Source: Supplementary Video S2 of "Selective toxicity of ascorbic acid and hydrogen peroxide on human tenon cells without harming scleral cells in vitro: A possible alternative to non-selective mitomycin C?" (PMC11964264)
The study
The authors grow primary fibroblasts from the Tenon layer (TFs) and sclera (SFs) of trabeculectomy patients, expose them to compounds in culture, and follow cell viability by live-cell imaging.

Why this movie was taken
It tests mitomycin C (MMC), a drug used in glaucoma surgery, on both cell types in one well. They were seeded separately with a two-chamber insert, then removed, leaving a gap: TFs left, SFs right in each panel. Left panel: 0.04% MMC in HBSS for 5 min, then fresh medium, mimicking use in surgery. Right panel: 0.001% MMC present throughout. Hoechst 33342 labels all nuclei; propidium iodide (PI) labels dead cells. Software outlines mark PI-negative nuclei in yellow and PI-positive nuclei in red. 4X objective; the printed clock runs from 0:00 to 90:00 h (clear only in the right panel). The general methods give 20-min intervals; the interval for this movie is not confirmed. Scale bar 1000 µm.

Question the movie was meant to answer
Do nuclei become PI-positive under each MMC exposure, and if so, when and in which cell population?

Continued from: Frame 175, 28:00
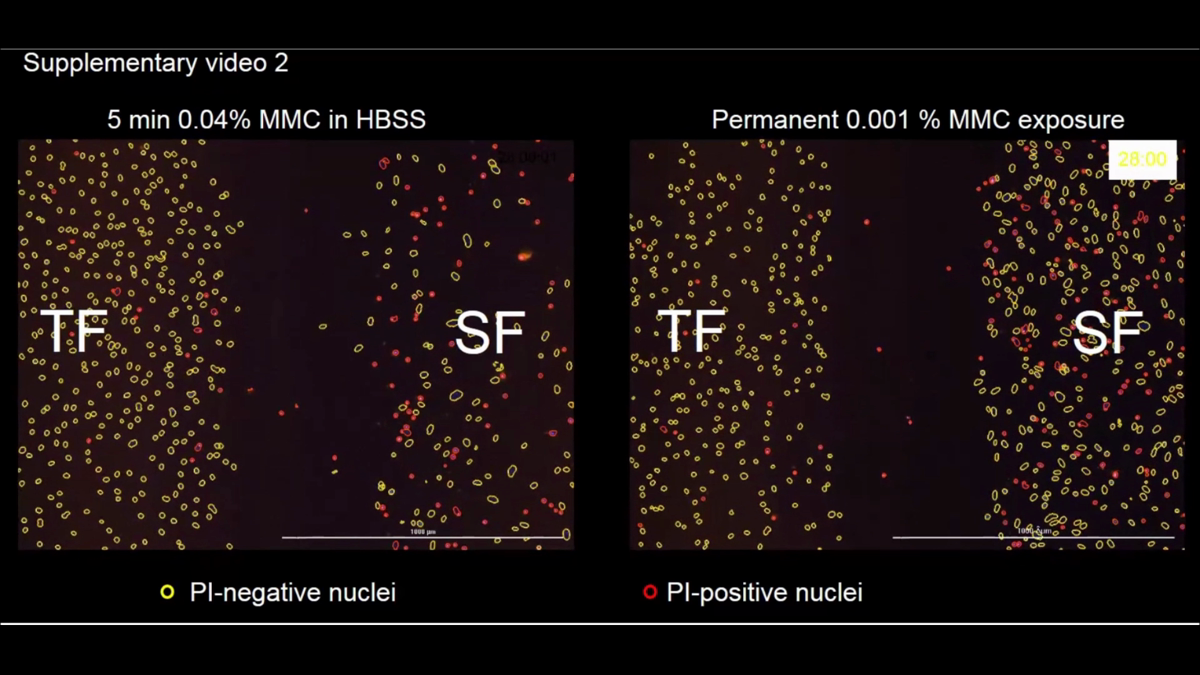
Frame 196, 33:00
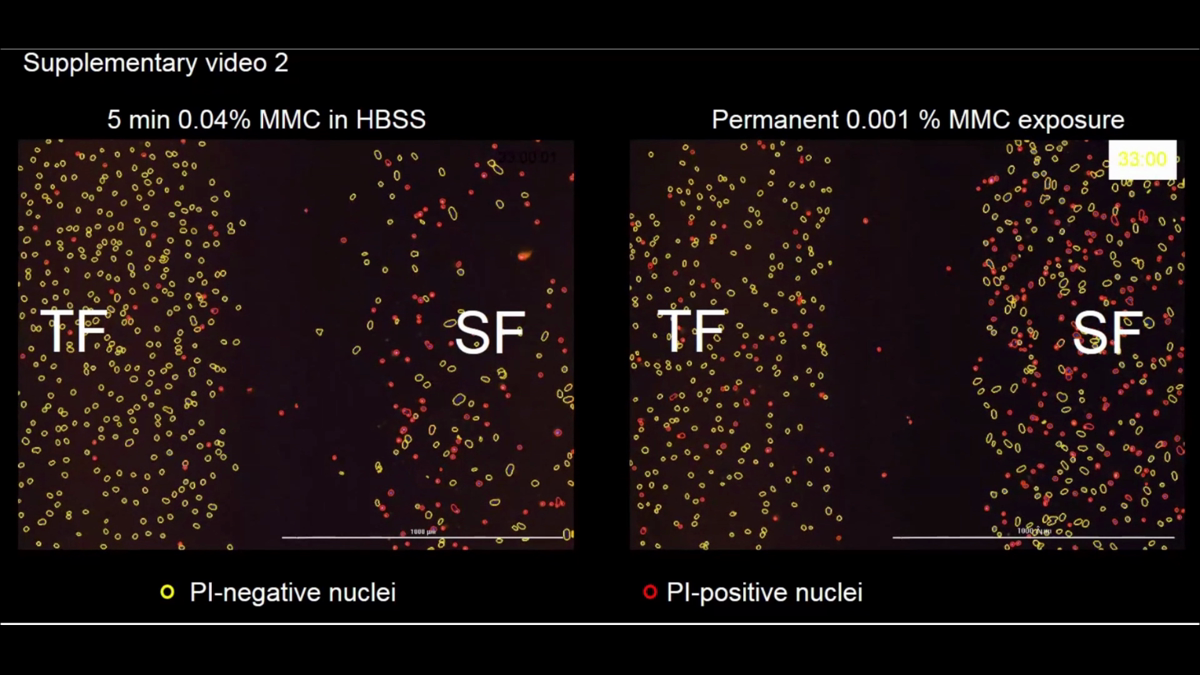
Death is now spreading through both cell types under permanent MMC. PI-positive SFs accumulate steadily across the sheet, reaching nearly half by 33:00. The PI-negative SF nuclei there have also become smaller, from a median of about 600 µm² at 11:30 to about 450 µm², so many intact cells may already be shrinking toward death, although fading Hoechst could shrink the outlines too. TFs given the same exposure have moved beyond isolated losses, with PI-positive nuclei making up about 18%, scattered from the interior to the front. Pulse-treated TFs reach only about 7%. If MMC stayed active, continuous exposure would have matched the pulse's concentration × time after about 3.3 hours and could be about tenfold higher now, so continuing crosslink formation may explain the faster TF loss.

The same argument does not fit the SFs: nearly half are PI-positive after the pulse as well, so the larger later dose under permanent exposure has brought no greater loss there so far. Late, sheet-wide death makes seeding damage alone less convincing, although repeated illumination of Hoechst-stained DNA could contribute, and no untreated well excludes that.

One pulse-treated SF that had crawled into the gap appears compact and PI-positive at 33:00, having excluded PI at 32:30; if that call lasts, migration did not mean the cell had escaped lethal injury. No intact cells have clearly entered the gap under permanent exposure.

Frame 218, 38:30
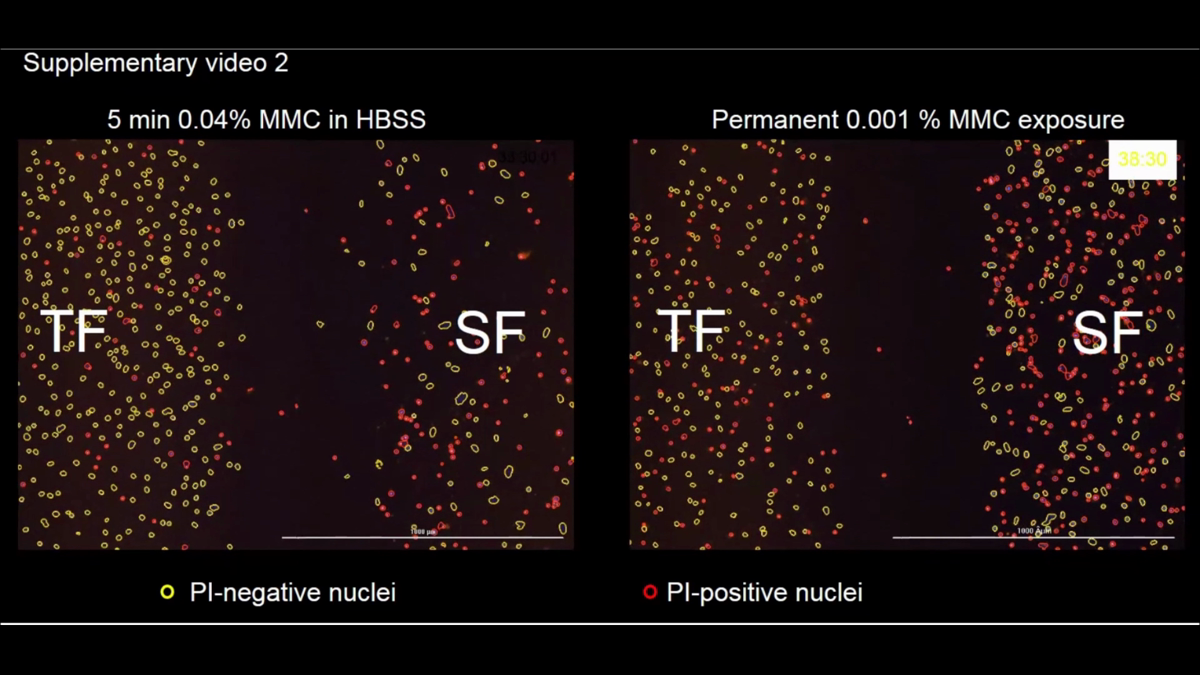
Dead scleral fibroblasts now outnumber living ones under both exposures. The SFs crossed the halfway point at about 34:00 after the pulse and 35:30 under permanent MMC, and about 60% are PI-positive in each by 38:30. Under permanent exposure the upper and middle parts of the sheet are the most depleted, while about half the SFs along the lower gap-facing edge still exclude PI, so death is not sweeping inward from the exposed front. Gradual accumulation without a synchronised burst would fit unsynchronised cells meeting crosslinks at different points in their cycles, though cycle stage is not visible here.

Tenon fibroblasts under permanent exposure reach about a third PI-positive, while pulse-treated TFs reach only about 14%. Continuous drug thus speeds death in TFs, yet SFs die almost equally fast under either exposure; perhaps the pulse alone already delivers a near-maximal lethal dose to SFs.

The PI-positive SF in the gap keeps its label, supporting true death after migration, while the farthest-advanced cell remains PI-negative but makes little headway. Neither front advances appreciably, so the living cells are not closing the gap, although membrane integrity alone cannot show whether their DNA is damaged.

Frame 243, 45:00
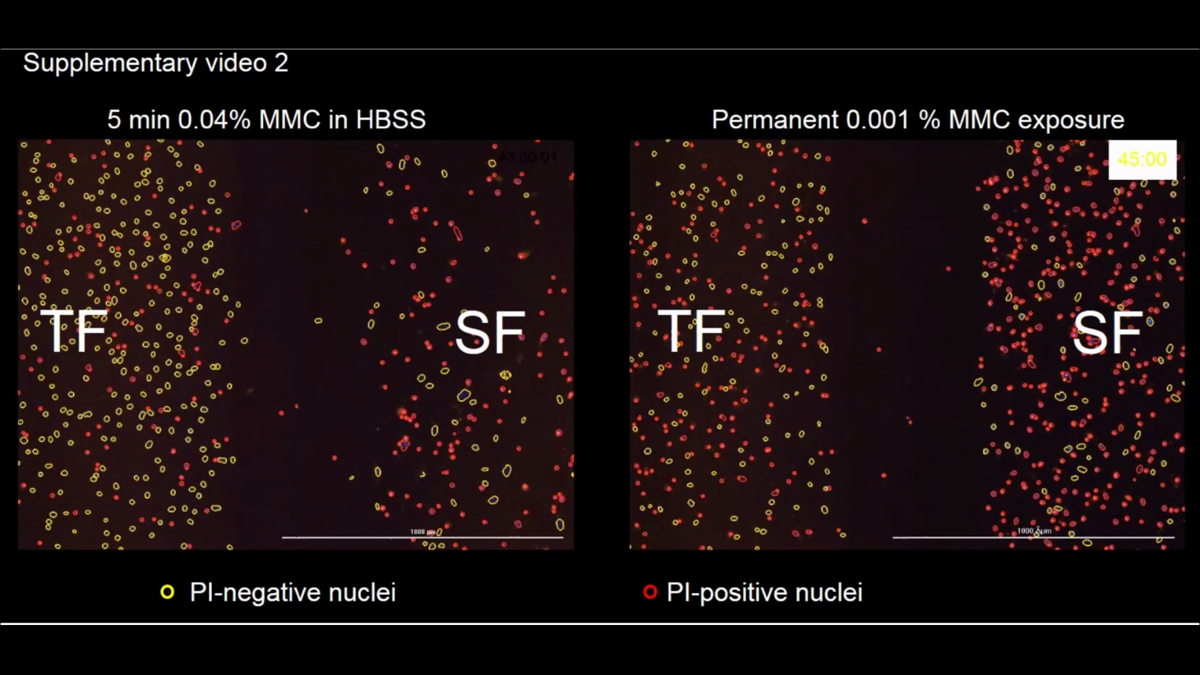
Scleral fibroblasts under permanent MMC are now mostly dead: PI-positive nuclei rise from about 60% at 38:30 to 80% at 45:00, leaving PI-negative SFs scattered singly or in small groups. The lower gap-facing edge, relatively spared before, is now losing cells too, so its survival was probably a delay rather than protection. Dead nuclei stay compact and largely in place, and no regrowth offsets the loss. SFs after the pulse die more slowly over this interval, from about 60% to 71%, so the two exposures begin to separate: a slower-dying remainder has outlasted the pulse.

Tenon fibroblasts under permanent exposure reach the halfway point at about 44:30, some nine hours after the SFs beside them. Pulse-treated TFs gain more PI-positive nuclei, including one at the front, though about three quarters stay intact. This suggests that lesions from a five-minute pulse can still kill cells nearly two days later, if MMC is the cause.

Among the pulse-treated SFs that had moved ahead of their front, two in the upper gap become PI-positive, one at about 40:30 and its neighbour at about 41:30, while those in the lower gap still exclude PI. The farthest-advanced cell also excludes PI but has almost stalled.

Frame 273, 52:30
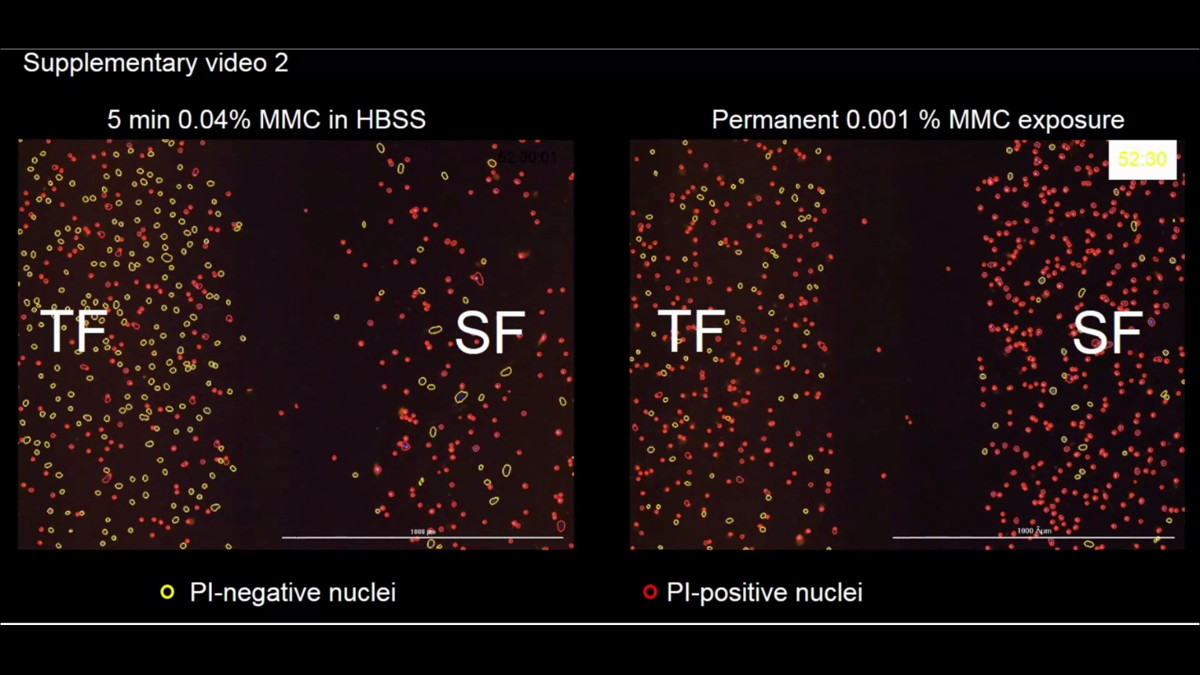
Scleral fibroblasts under permanent MMC are close to complete loss: more than nine in ten are PI-positive and only isolated PI-negative nuclei remain at 52:30. Further deaths must slow as few cells remain to die, so a plateau would not imply recovery. TFs in the same well follow, with PI-positive nuclei now outnumbering PI-negative ones by more than two to one. Their susceptibility therefore looks delayed rather than absent, perhaps because lesions accumulate or kill more slowly in them.

Pulse-treated TFs also keep dying, inside the sheet and near the front, but about 60% still exclude PI, so the exposures remain distinct for this cell type. Pulse-treated SFs, by contrast, are now about 80% PI-positive, so after the pulse too the SFs are far ahead of the TFs in the same well.

Among those SFs, one at the lower front turns PI-positive at 45:30 and another near the gap by 51:00, and both stay so. The farthest-advanced cell, nearly stationary until 50:00, shifts abruptly back toward the SFs by 51:00, by about 100 µm. It probably lost adhesion and recoiled, although it still excludes PI and then edges slowly back toward the TFs.

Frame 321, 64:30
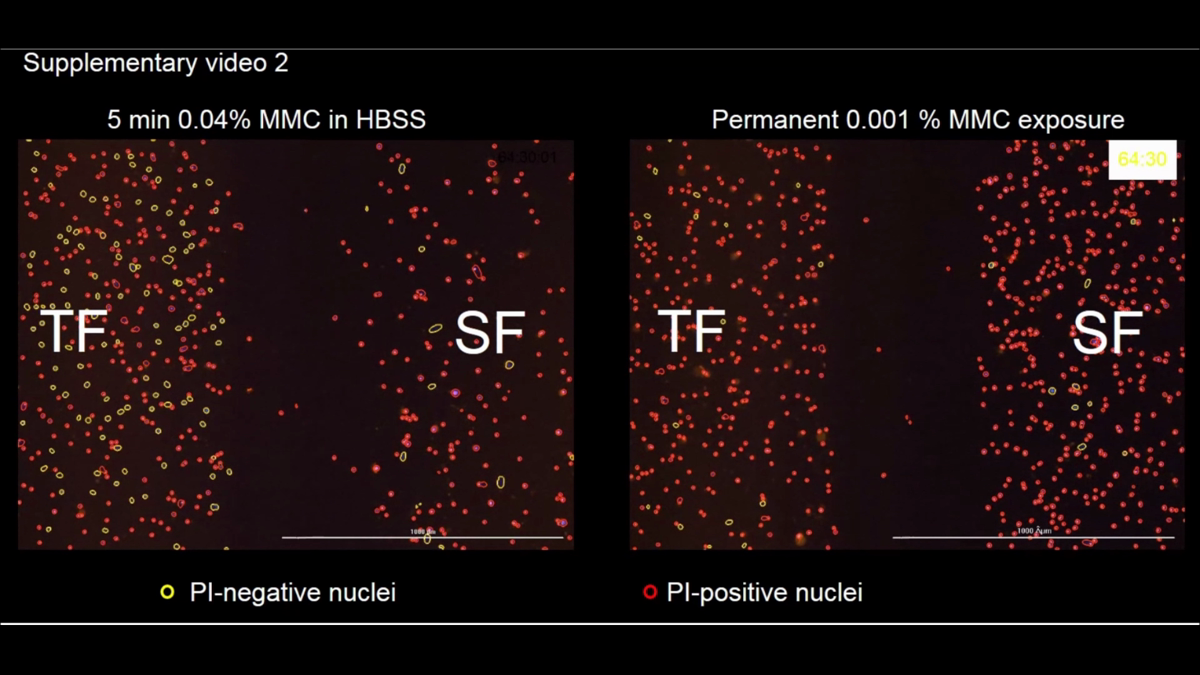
Membrane failure has now nearly eliminated the Tenon fibroblasts under permanent MMC: PI-negative TFs dwindle throughout the interval, leaving about 6% by 64:30. They have followed the SFs toward near-total loss roughly 9–11 hours behind. The few remaining SFs in that well go on dying as well, from about 25 PI-negative nuclei at 52:30 to fewer than ten; the slowing simply reflects how few are left.

Pulse-treated TFs also die faster: they pass the halfway point at about 58:00, a full day after the SFs in their well, and PI-positive nuclei now outnumber PI-negative ones about two to one. The exposures thus increasingly differ in timing rather than in whether TFs die. Because the drug was removed after five minutes, these deaths probably reflect unrepaired lesions, although cumulative light exposure remains uncontrolled.

In the gap, a pulse-treated TF just ahead of its front becomes PI-positive by 54:30 and an SF by 55:00. The SF that had recoiled flickers positive at about 57:00 and is lastingly so from 60:00, so its recoil was probably an early step in dying. The few surviving pulse-treated SFs, about a dozen, include large, oval nuclei, perhaps in arrested cells; in human Tenon fibroblasts, much lower MMC doses induce senescence with enlarged nuclei (PMC7310836).

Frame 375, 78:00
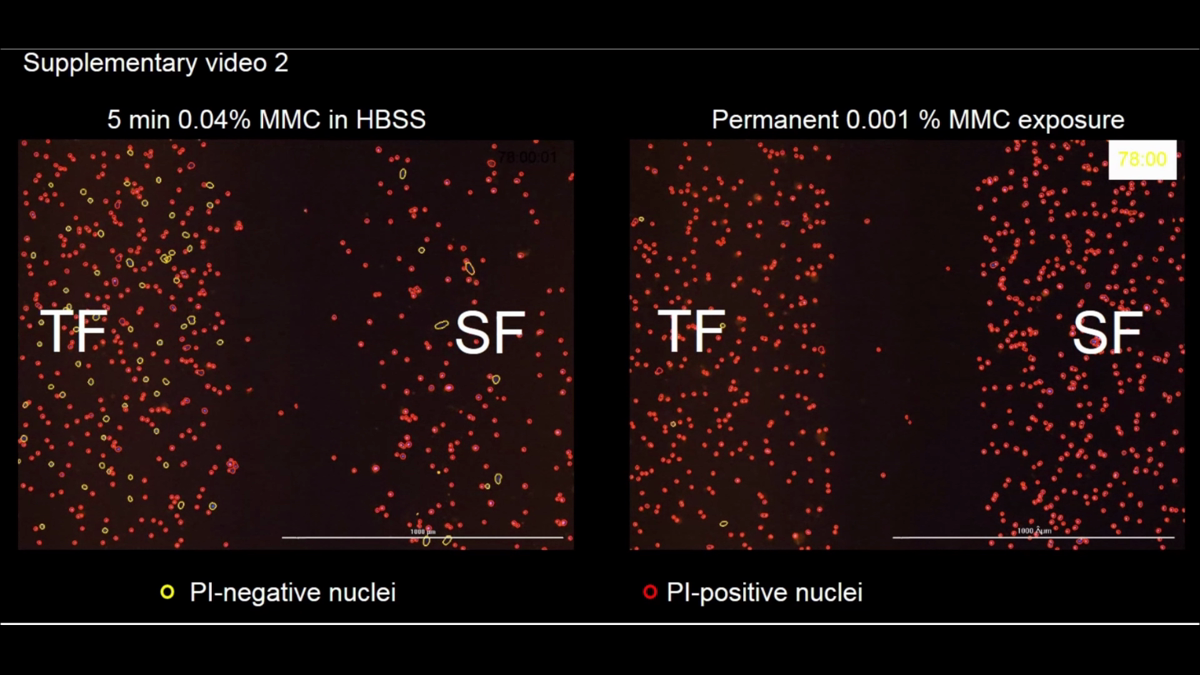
Continuous MMC has now run almost to completion: no clear PI-negative SF remains by 78:00, and only a few TFs in that well still exclude PI. The long delay between the two populations has ended in the same outcome, with no recovery or regrowth from either.

Pulse-treated TFs die gradually rather than in a burst. PI-negative nuclei thin throughout the sheet to roughly half their number at 64:30, leaving survivors as a scattered minority. The slow, staggered loss fits damage that kills each cell at a different time, though late culture stress or light could add to it. At the lower front, a loose group of mostly dead TF nuclei is pulled into a tight clump ahead of the sheet within half an hour, at about 76:30, gathering around nuclei that had still excluded PI; by 78:00 every nucleus in the clump is called PI-positive. A last adherent cell probably contracted or detached as it died and dragged its dead neighbours with it.

The pulse-treated SFs have nearly levelled off. A handful of large, oval PI-negative nuclei remain, some shifting slightly, so they are probably living, spread cells. Their size would fit cell-cycle arrest without division, but DNA content is not measured. One had briefly been called PI-positive, which was probably an overlapping dead neighbour.

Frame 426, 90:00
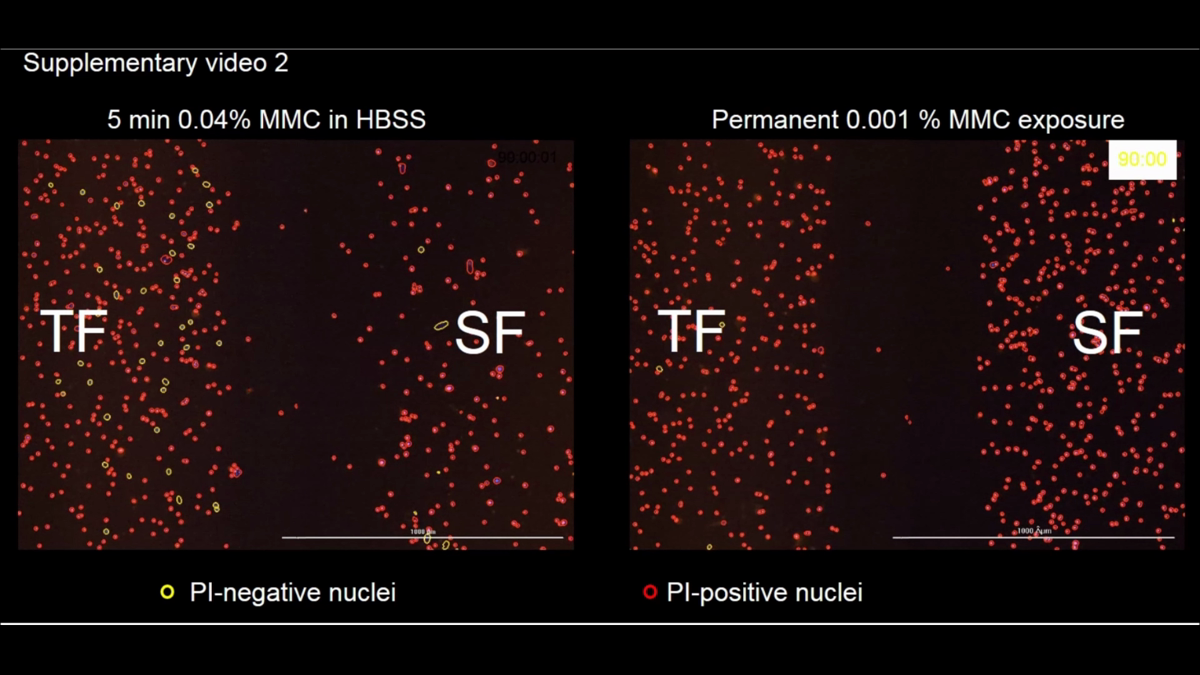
A few of the last pulse-treated scleral fibroblasts are still dying at 90:00. One rounded nucleus turns PI-positive by about 81:00 and another, which first shrinks and rounds, by 84:30; both stay positive. Two large oval nuclei are also called PI-positive, one lastingly from 83:00 and one from 89:00, but these calls are less certain. Their interiors stay dim beside the brightly stained compact dead nuclei, and a dead nucleus touches each one when its label changes, so the software may have merged neighbours. If real, their membranes leak only weakly and without marked chromatin condensation. About four SFs still exclude PI, including at least one with a large elongated nucleus.

Pulse-treated TFs also keep thinning gradually, and about a tenth still exclude PI. The PI-positive clump at their lower front persists, supporting real death. Under permanent exposure almost no PI-negative cells remain, apart from a few TFs.

Both exposures are thus followed by extensive, delayed death without gap closure, SFs preceding TFs under either exposure. Attributing all of it to MMC still requires an untreated control.

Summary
TFs and SFs would normally spread into the gap between them. MMC, once reduced inside cells, crosslinks DNA, and PI reports only the late stage when a dying cell's membrane fails. Through 8:00 almost all nuclei excluded PI, apart from baseline dead cells and a few early SF losses. From about 13:00–14:00 SFs under both exposures accumulated lasting PI-positive nuclei, the pulse-treated SFs first, and a few TFs followed around 21:00–23:00. Half the SFs were PI-positive by about 34:00 after the pulse and 35:30 under permanent exposure. From about 40:00 the exposures separated: permanent SFs reached about 80% at 45:00 and over 90% at 52:30, while pulse-treated SFs slowed, leaving about a dozen from 64:30 and about four at 90:00. TFs died later and depended more on exposure: half were PI-positive by about 44:30 under permanent MMC, with near-total loss by 64:30, but only by about 58:00 after the pulse, with about a tenth surviving at 90:00. After the pulse some cells entered the gap, narrowing it by roughly 80 µm by 33:00 before the leading SFs died; under permanent MMC neither front advanced appreciably. The delay fits DNA damage, which was not measured here.

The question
Yes: nuclei become PI-positive in both populations under both exposures, after a delay of many hours, and SFs precede TFs in each well. Frames at 0:00 and 3:00 show the mostly intact baseline; 23:00 shows clear SF death (about 29% after the pulse, 16% under permanent MMC) with few TF deaths; 38:30 shows about 60% of SFs dead under both exposures; 45:00 shows SFs mostly dead under permanent exposure while about half the TFs beside them survive; 90:00 shows near-total loss there, with some pulse-treated TFs still PI-negative. The movie answers whether, roughly when and where PI uptake occurs. It only partly answers whether MMC causes it, because it shows no untreated well, replicate or light control. The paper's companion co-culture movies help for the first day: in wells given ascorbate or peroxide with protective catalase, in the same layout and dyes, only about 1% of TFs and 2–4% of SFs are PI-positive at 24 h, so seeding and staining alone need not kill SFs this early. They cannot exclude light or culture stress later, and sparse pulse-treated SFs and software errors limit exact counts.

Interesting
First, SFs die before TFs in the same well, by roughly 9–11 hours under permanent exposure and about a day, at the halfway point, after the pulse. The exposures change TF timing strongly but SF half-time hardly at all. SFs might activate more MMC, repair less or cycle faster, or be stressed by seeding. The order is clear; the cause is uncertain. Density-matched, untreated and multi-donor cultures, with crosslink, γH2AX and EdU assays, would test this.

Second, several late pulse-treated SF survivors have large oval nuclei. This could mean cell-cycle arrest: in human Tenon fibroblasts, much lower MMC doses induce senescence with enlarged nuclei (PMC7310836). Two of them are finally called PI-positive while still large, but their PI signal is faint and dead nuclei touch them, so a necrosis-like death is not shown. Confidence is moderate for the shapes, low for the mechanism. DNA content, p21 and live caspase reporters, with raw PI intensities, would help.

Third, some pulse-treated SFs migrate into the gap before dying; one recoils by about 100 µm by 51:00 and is lastingly PI-positive from 60:00. Lethal damage may spare motility until adhesion fails. Confidence is moderate for the sequence in this cell, low for generality. Single-cell tracking with membrane, adhesion and caspase reporters could test it.

